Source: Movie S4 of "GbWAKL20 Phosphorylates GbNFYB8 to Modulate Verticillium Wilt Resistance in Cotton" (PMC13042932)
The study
The authors study GbWAKL20, from the cotton Gossypium barbadense, and its role in the response to the fungus Verticillium dahliae. Part of the work asks where the protein is located in plant cells.

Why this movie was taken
It is one of four time-lapse movies (S1-S4) accompanying the localization experiments. GbWAKL20-GFP (green, 35S promoter) is transiently expressed in Nicotiana benthamiana leaf epidermal cells by Agrobacterium infiltration; stills were taken by confocal microscopy three days later. Red is probably a co-expressed marker; the paper used plasma membrane, Golgi, endoplasmic reticulum and nuclear markers, but does not say which is in this movie. No fungal treatment is mentioned for it. Layout: red top left, green top right, a black panel bottom left (content not stated), red-green merge bottom right with yellow arrows added by the authors. Frame interval and duration are not given; a scale bar is drawn but its label is hard to read.

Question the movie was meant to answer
Where is the GbWAKL20-GFP signal in the cells relative to the red signal, and does its distribution change over time?

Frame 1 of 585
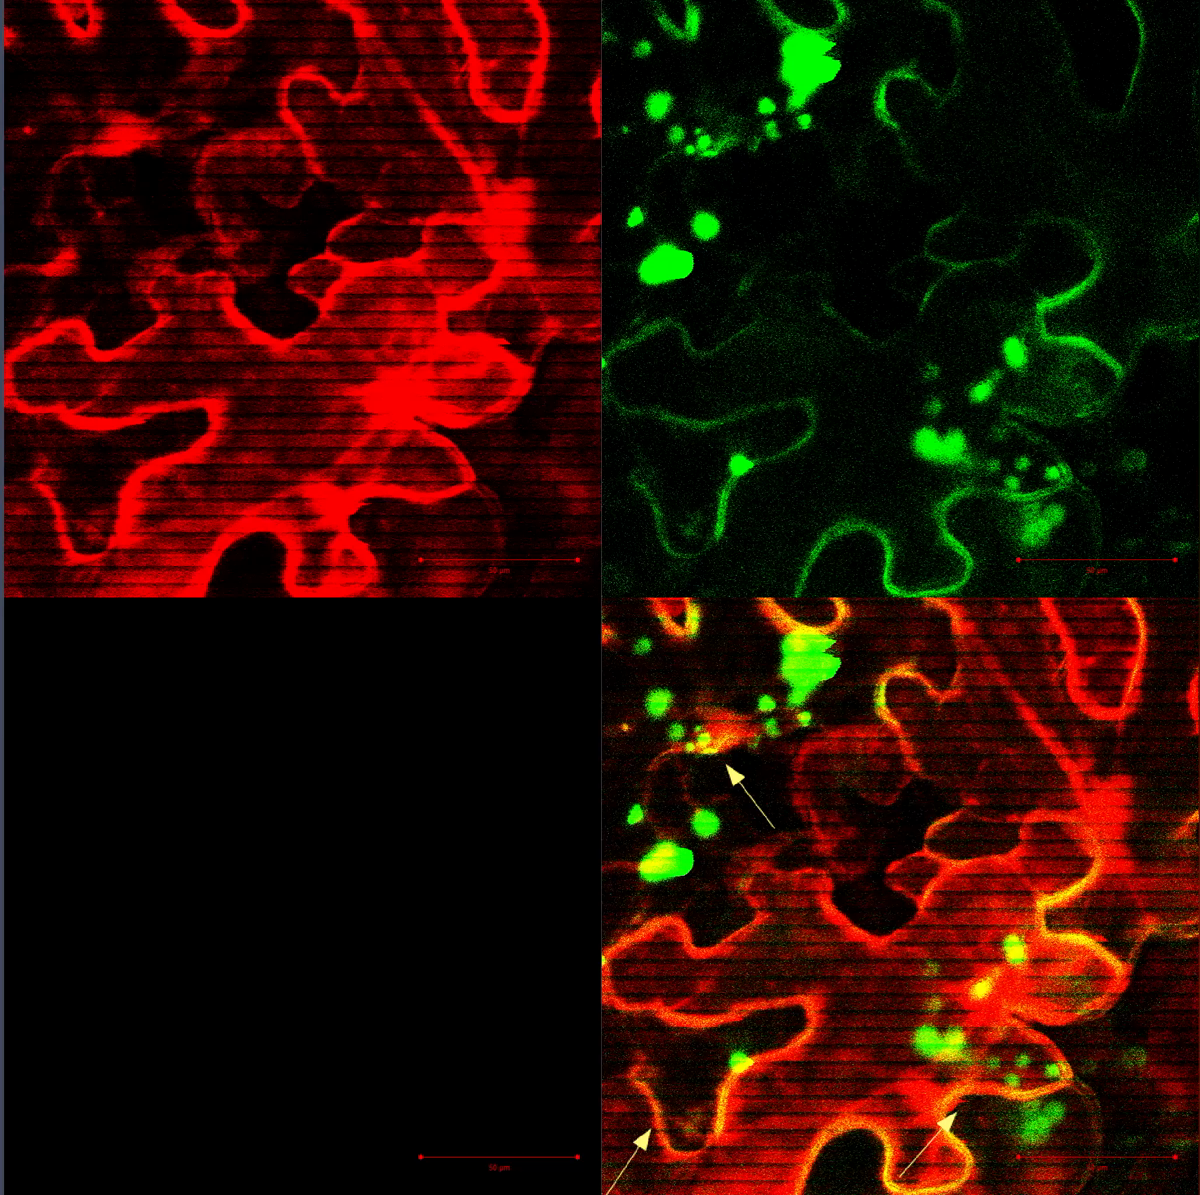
These are lobed leaf pavement cells, in which a large central vacuole presses the cytoplasm into a thin layer against the wall, joined by strands that cross the vacuole. Streaming along actin normally carries organelles through both. Wall-associated kinases typically span the plasma membrane, with an outer domain facing wall pectin and a kinase inside. They are made at the ER, pass through the Golgi and can be retrieved by endocytosis. The movie asks which of these places GbWAKL20-GFP occupies, and whether it moves between them.

At the start, GbWAKL20-GFP occupies two pools. A faint one follows the cell outlines and overlaps the marker, as expected at the plasma membrane, although cortical cytoplasm lies too close to separate here. A much brighter pool sits in rounded bodies, many beside marker-rich cytoplasm. Most carry only weak signal in the marker channel, about twice their surroundings, which bleed-through from such bright GFP could produce. If the bar is 50 µm, as its label appears to read, they run from about 2 to 15 µm wide, and the largest, which lies broadly against the upper cell edge, is nearer 20 µm, although saturation enlarges them. Most are too large for single Golgi stacks or ordinary endosomes; they could be clustered compartments or aggregates from 35S overexpression. The marker also fills cytoplasmic masses and strands, so it probably labels ER rather than only plasma membrane. The largest body's jagged edge may mean that it moved during the scan.

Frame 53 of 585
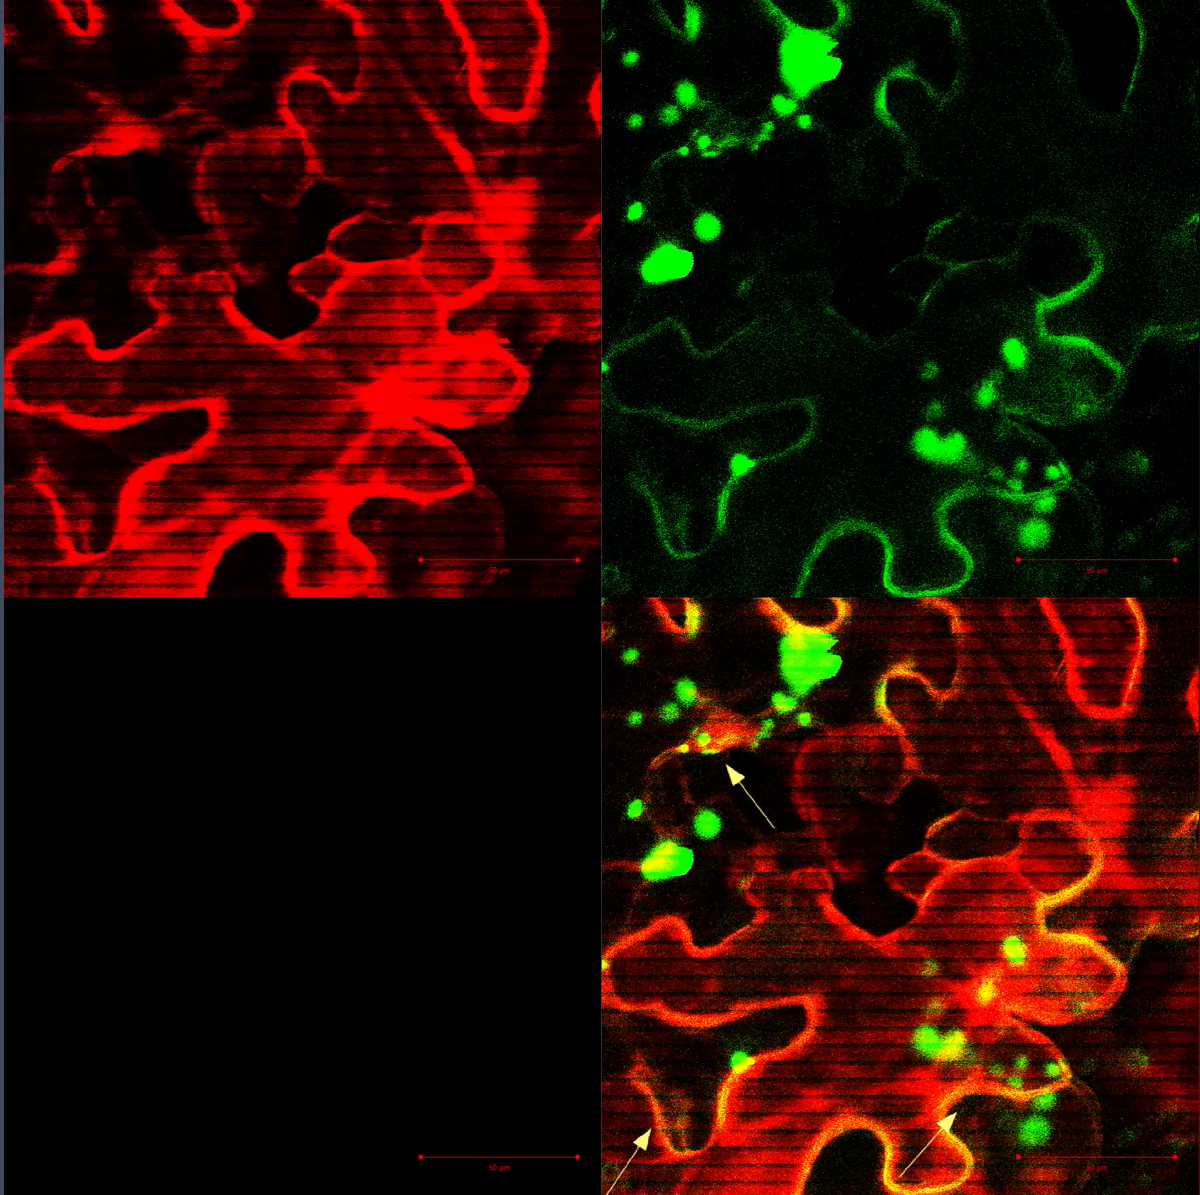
The cytoplasm is streaming, and it carries some of the GbWAKL20-GFP bodies while others stay put. Beside the marker-rich cytoplasm in the upper-left cell, several small and medium bodies change places, and the smallest now line up along the edge of that cytoplasm and the strand leading from it. This suggests transport in the cytoplasm, probably by myosin along actin, rather than drifting free in the vacuole. The marker's own strands also remodel: a thick mass near the lower lobes thins, and part of a long strand fades, as strands do when they shift or leave the focal plane. In the lower cell a blurred patch becomes two distinct round bodies, through separation or a change in focus.

The largest bodies barely move, so they may be anchored or too bulky to carry. The biggest keeps its jagged edge in place, so that edge indicates local jitter or a scanning effect, not travel. The faint outline pool is steady, with no visible exchange between it and the bodies.

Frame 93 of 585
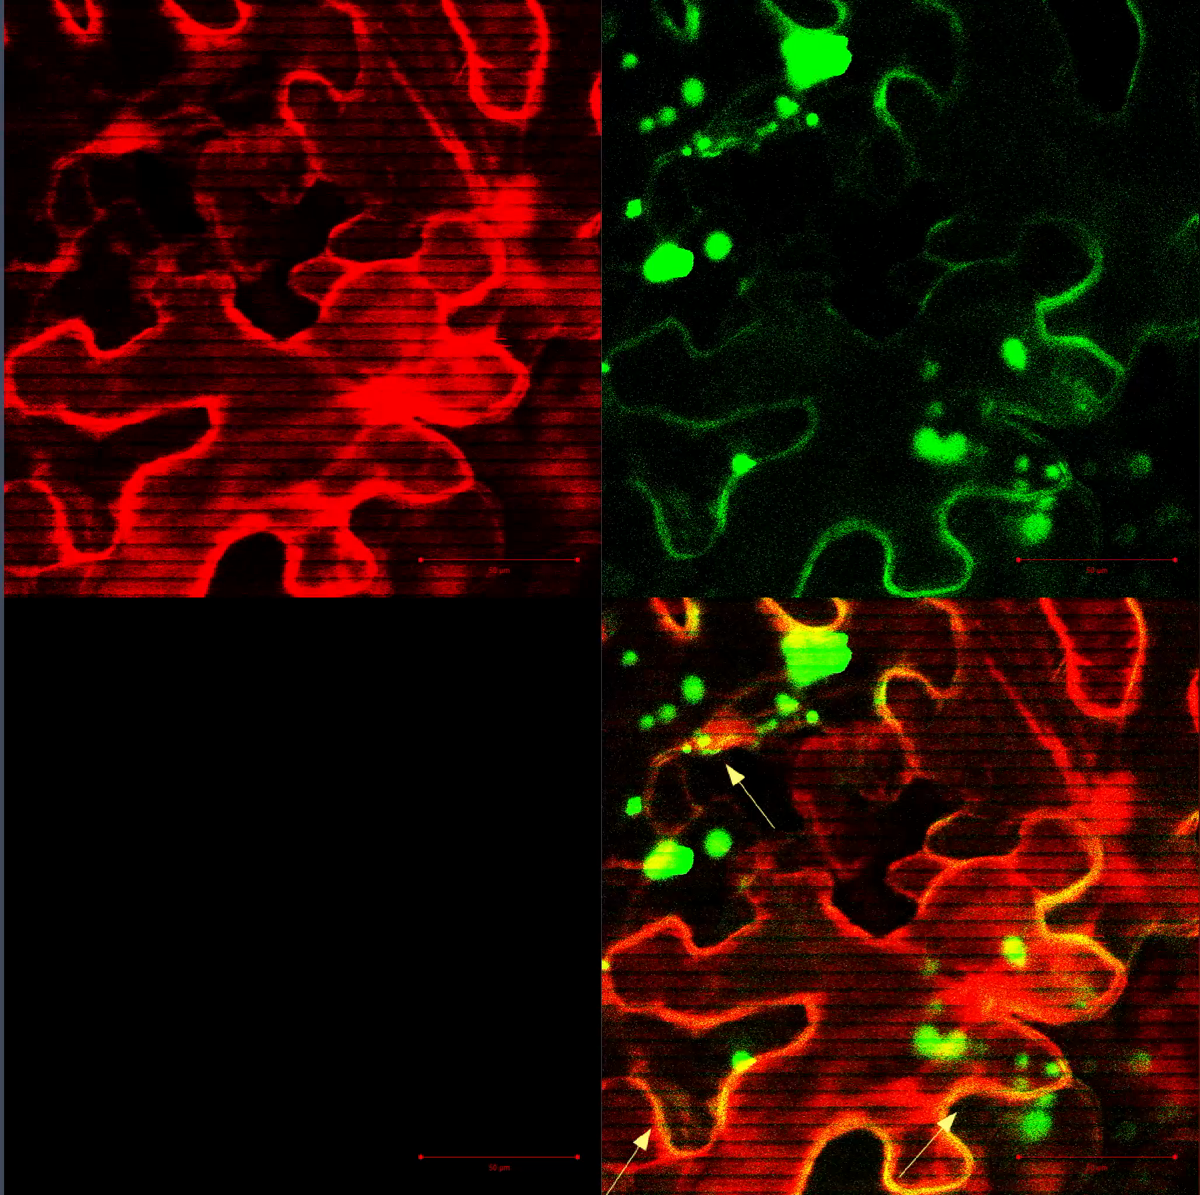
The marker-rich mass in the middle of the large lower cell loses its GbWAKL20-GFP body: the body holds its position, then shrinks and dims, and is almost gone by now, while the mass itself persists. No neighbouring body or outline brightens to match, and nearby bodies stay bright, so streaming probably carried this one out of the focal plane rather than the whole plane shifting. Loss in place, fusion or release of the protein would look much the same, so the disappearance alone does not show that the body was moving.

In the upper-left cell, transport continues slowly. A medium round body slides about 7 µm past its large, nearly stationary neighbour, if the bar is 50 µm, and the smaller ones shift slightly. Around the marker-rich cytoplasm there, fine strands now carry faint GFP as well as marker, suggesting a little receptor in the ER or cytoplasm, perhaps newly made protein, although signal bleed-through could contribute.

The largest body's edge has become smoother while it stays put, again favouring local jitter or a scan effect. The outline pool is unchanged.

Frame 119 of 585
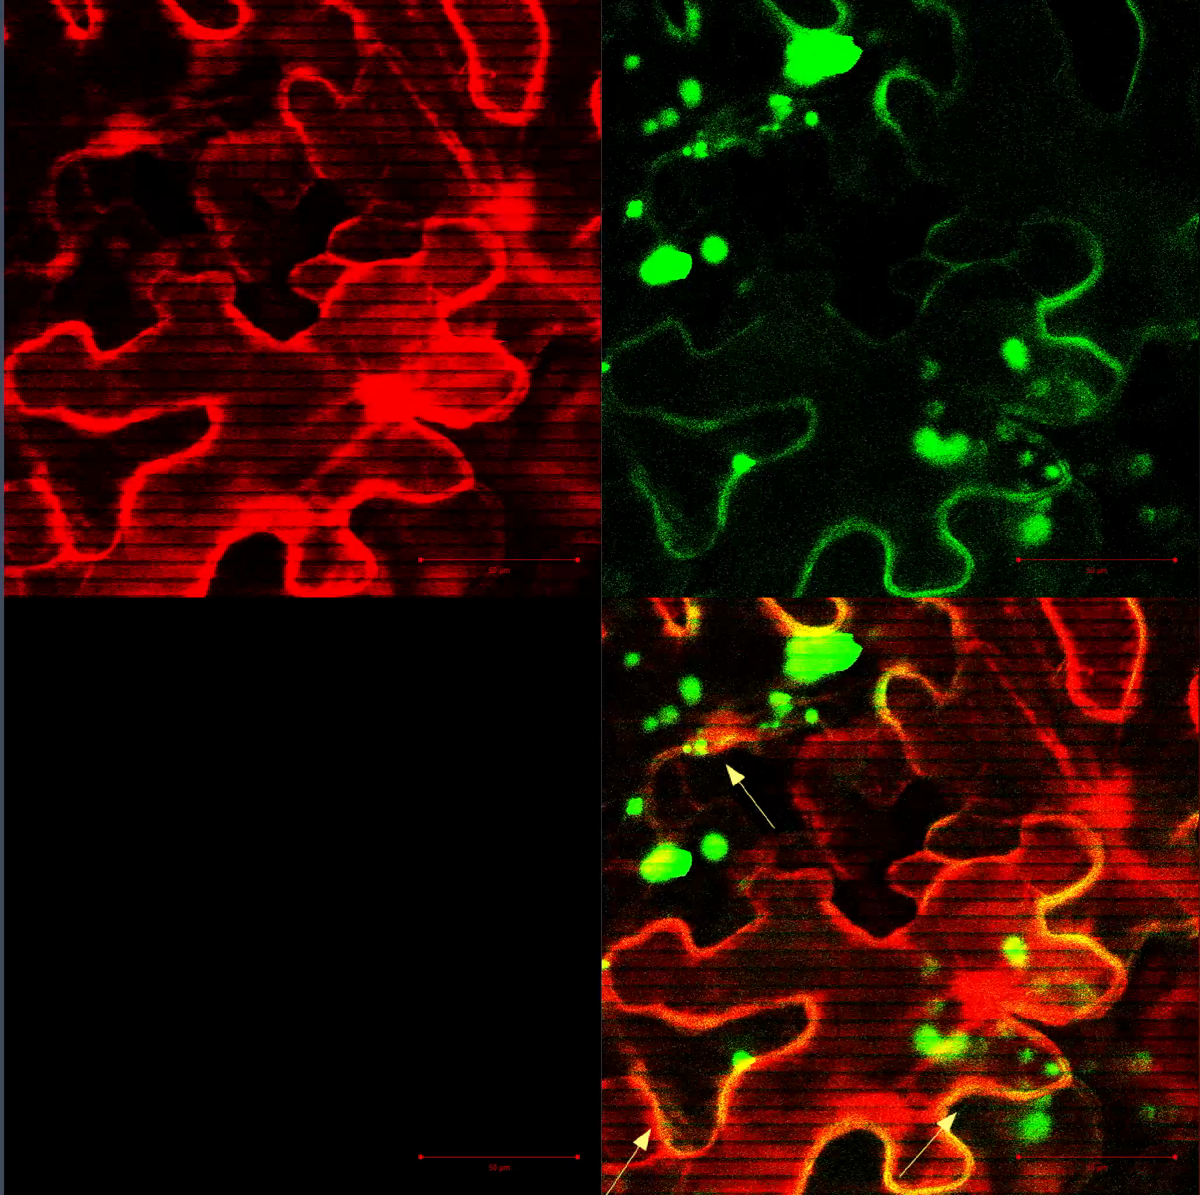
The marker-rich cytoplasm of the large lower cell is reorganising into a compact mass with strands running from it. A broad haze between the mass and the lower lobes gradually sharpens into a distinct diagonal strand, while the mass stays in place. Streaming and actin remodelling probably rearrange ER-rich cytoplasm this way, though a slight focal change could also sharpen a strand. A stable hub with radiating strands would fit cytoplasm around the nucleus, but no nuclear outline confirms that.

GbWAKL20-GFP bodies keep moving locally. In the upper-left cell, the row of small bodies along the strand breaks up: some now sit against a medium body, and others are no longer visible in this plane. Contact does not show fusion. Small bodies in the lower-right lobe also change places, and faint, blurred GFP patches in the lobe above become clearer, probably bodies near the focal plane.

The large bodies stay nearly fixed and the outline pool is steady, so transport still shows no visible delivery to the cell edge.

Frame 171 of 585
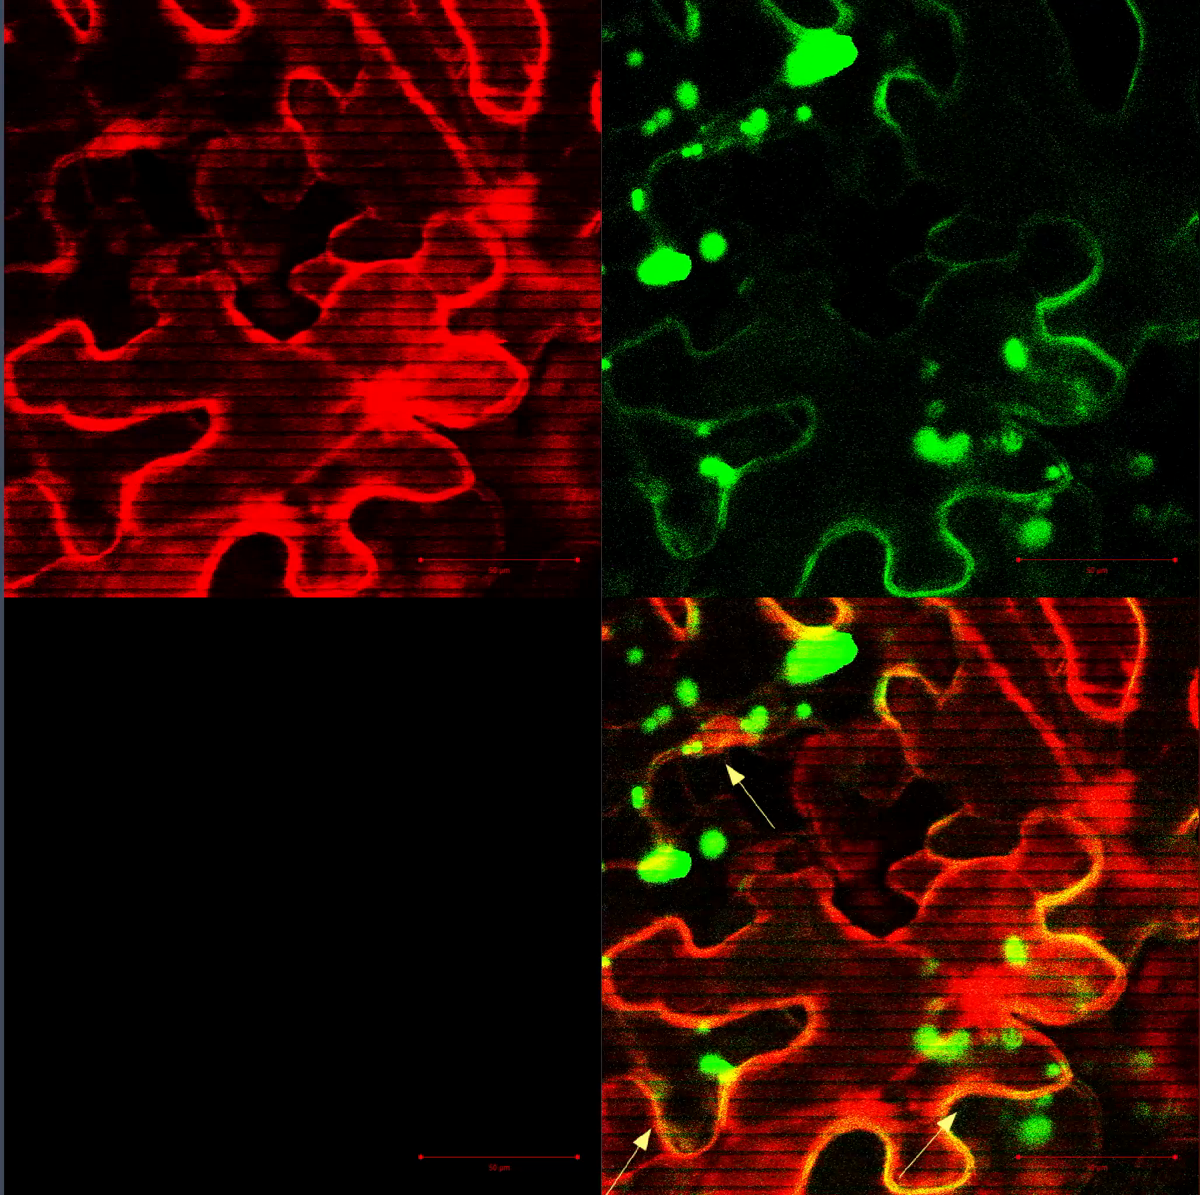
Streaming now brings receptor bodies into the wedge-shaped cell beside the large lower cell. A small GbWAKL20-GFP body appears at this cell's upper edge early in the interval and stays there. The body at its corner grows and extends inward, either because more material gathers there or because more of it enters the focal plane. Both lie against the cell edge, but the outline beside them does not brighten, so they are probably in cortical cytoplasm with no sign that receptor is being delivered to the membrane.

In the upper-left cell, the small bodies right of the marker-rich cytoplasm travel together toward it, steadily and only several micrometres, while becoming a tighter cluster. That directed path along a strand fits actin-guided transport better than diffusion; whether they fuse remains unresolved.

The marker's long diagonal band in the upper right gradually thickens without matching GFP, so ER-rich cytoplasm may be flowing in, or the band may be coming into focus. The largest bodies remain nearly fixed.

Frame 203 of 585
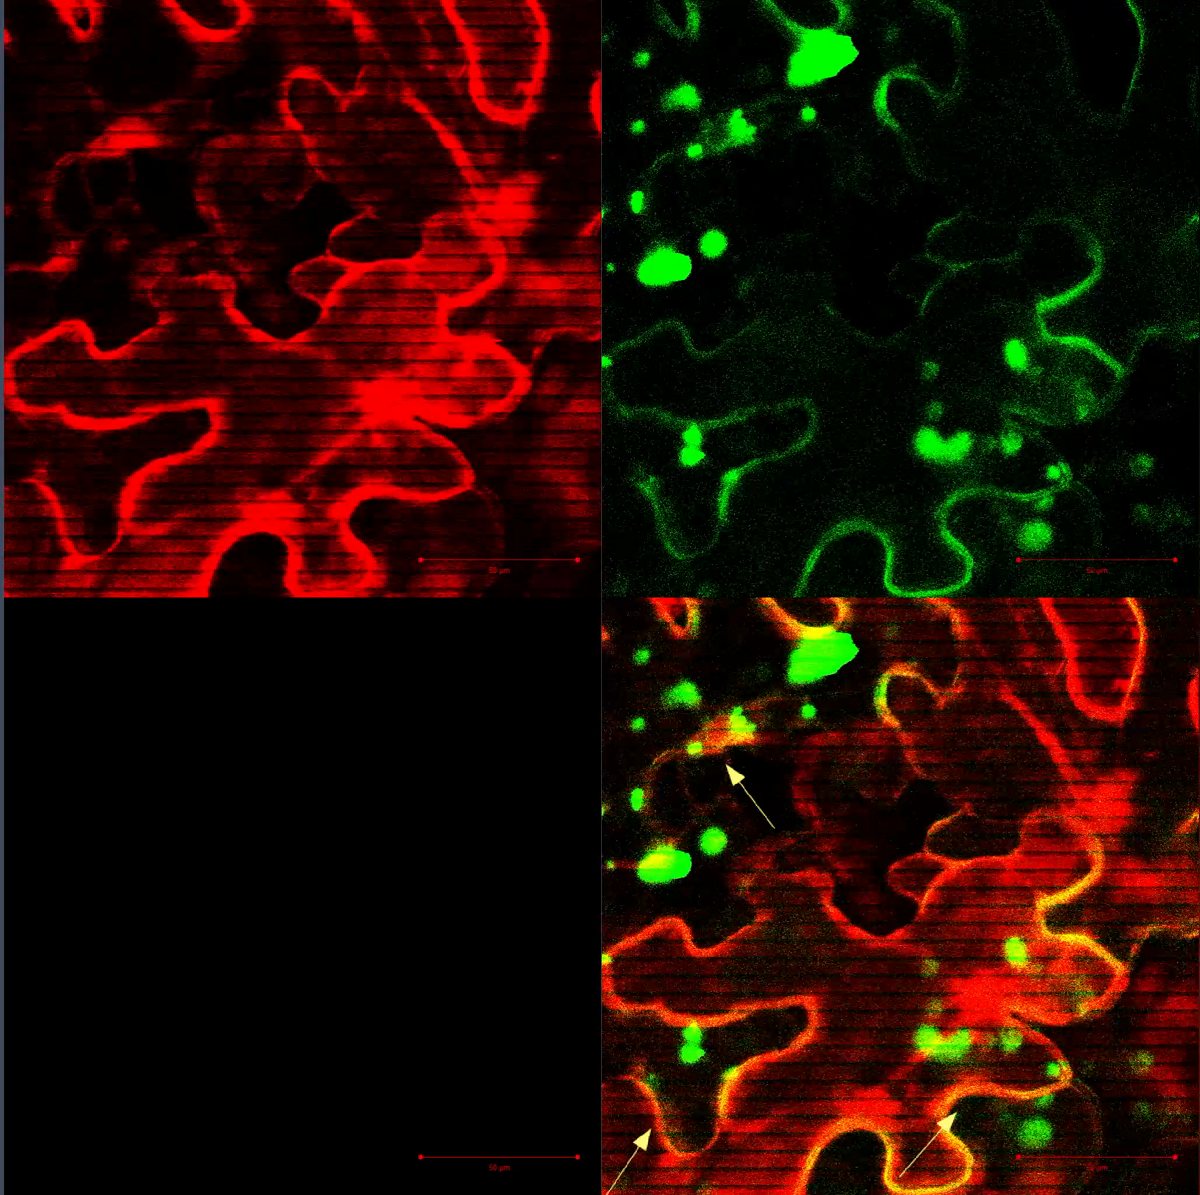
The receptor body at the corner of the wedge-shaped cell turns out to be mobile cargo. It pulls away from the cell edge early in the interval, crosses a few micrometres to the small GbWAKL20-GFP body near the upper edge, and then stays beside it. The inward extension noted before was therefore probably the start of this departure. Cytoplasmic streaming is the likeliest carrier; the two bodies touch but remain distinct, so fusion is not shown. The outline left at the corner shows no lasting rise, so the body gave no visible receptor to the membrane.

In the upper-left cell, the medium cluster keeps moving into the marker-rich cytoplasm and now partly overlaps it. Its irregular shape suggests several packed bodies, gathered but not necessarily inside the ER.

The marker's diagonal band gradually loses its upper half, reversing its thickening. This fits a shifting cytoplasmic strand, although it may be leaving focus. The largest bodies and the outline pool stay put.

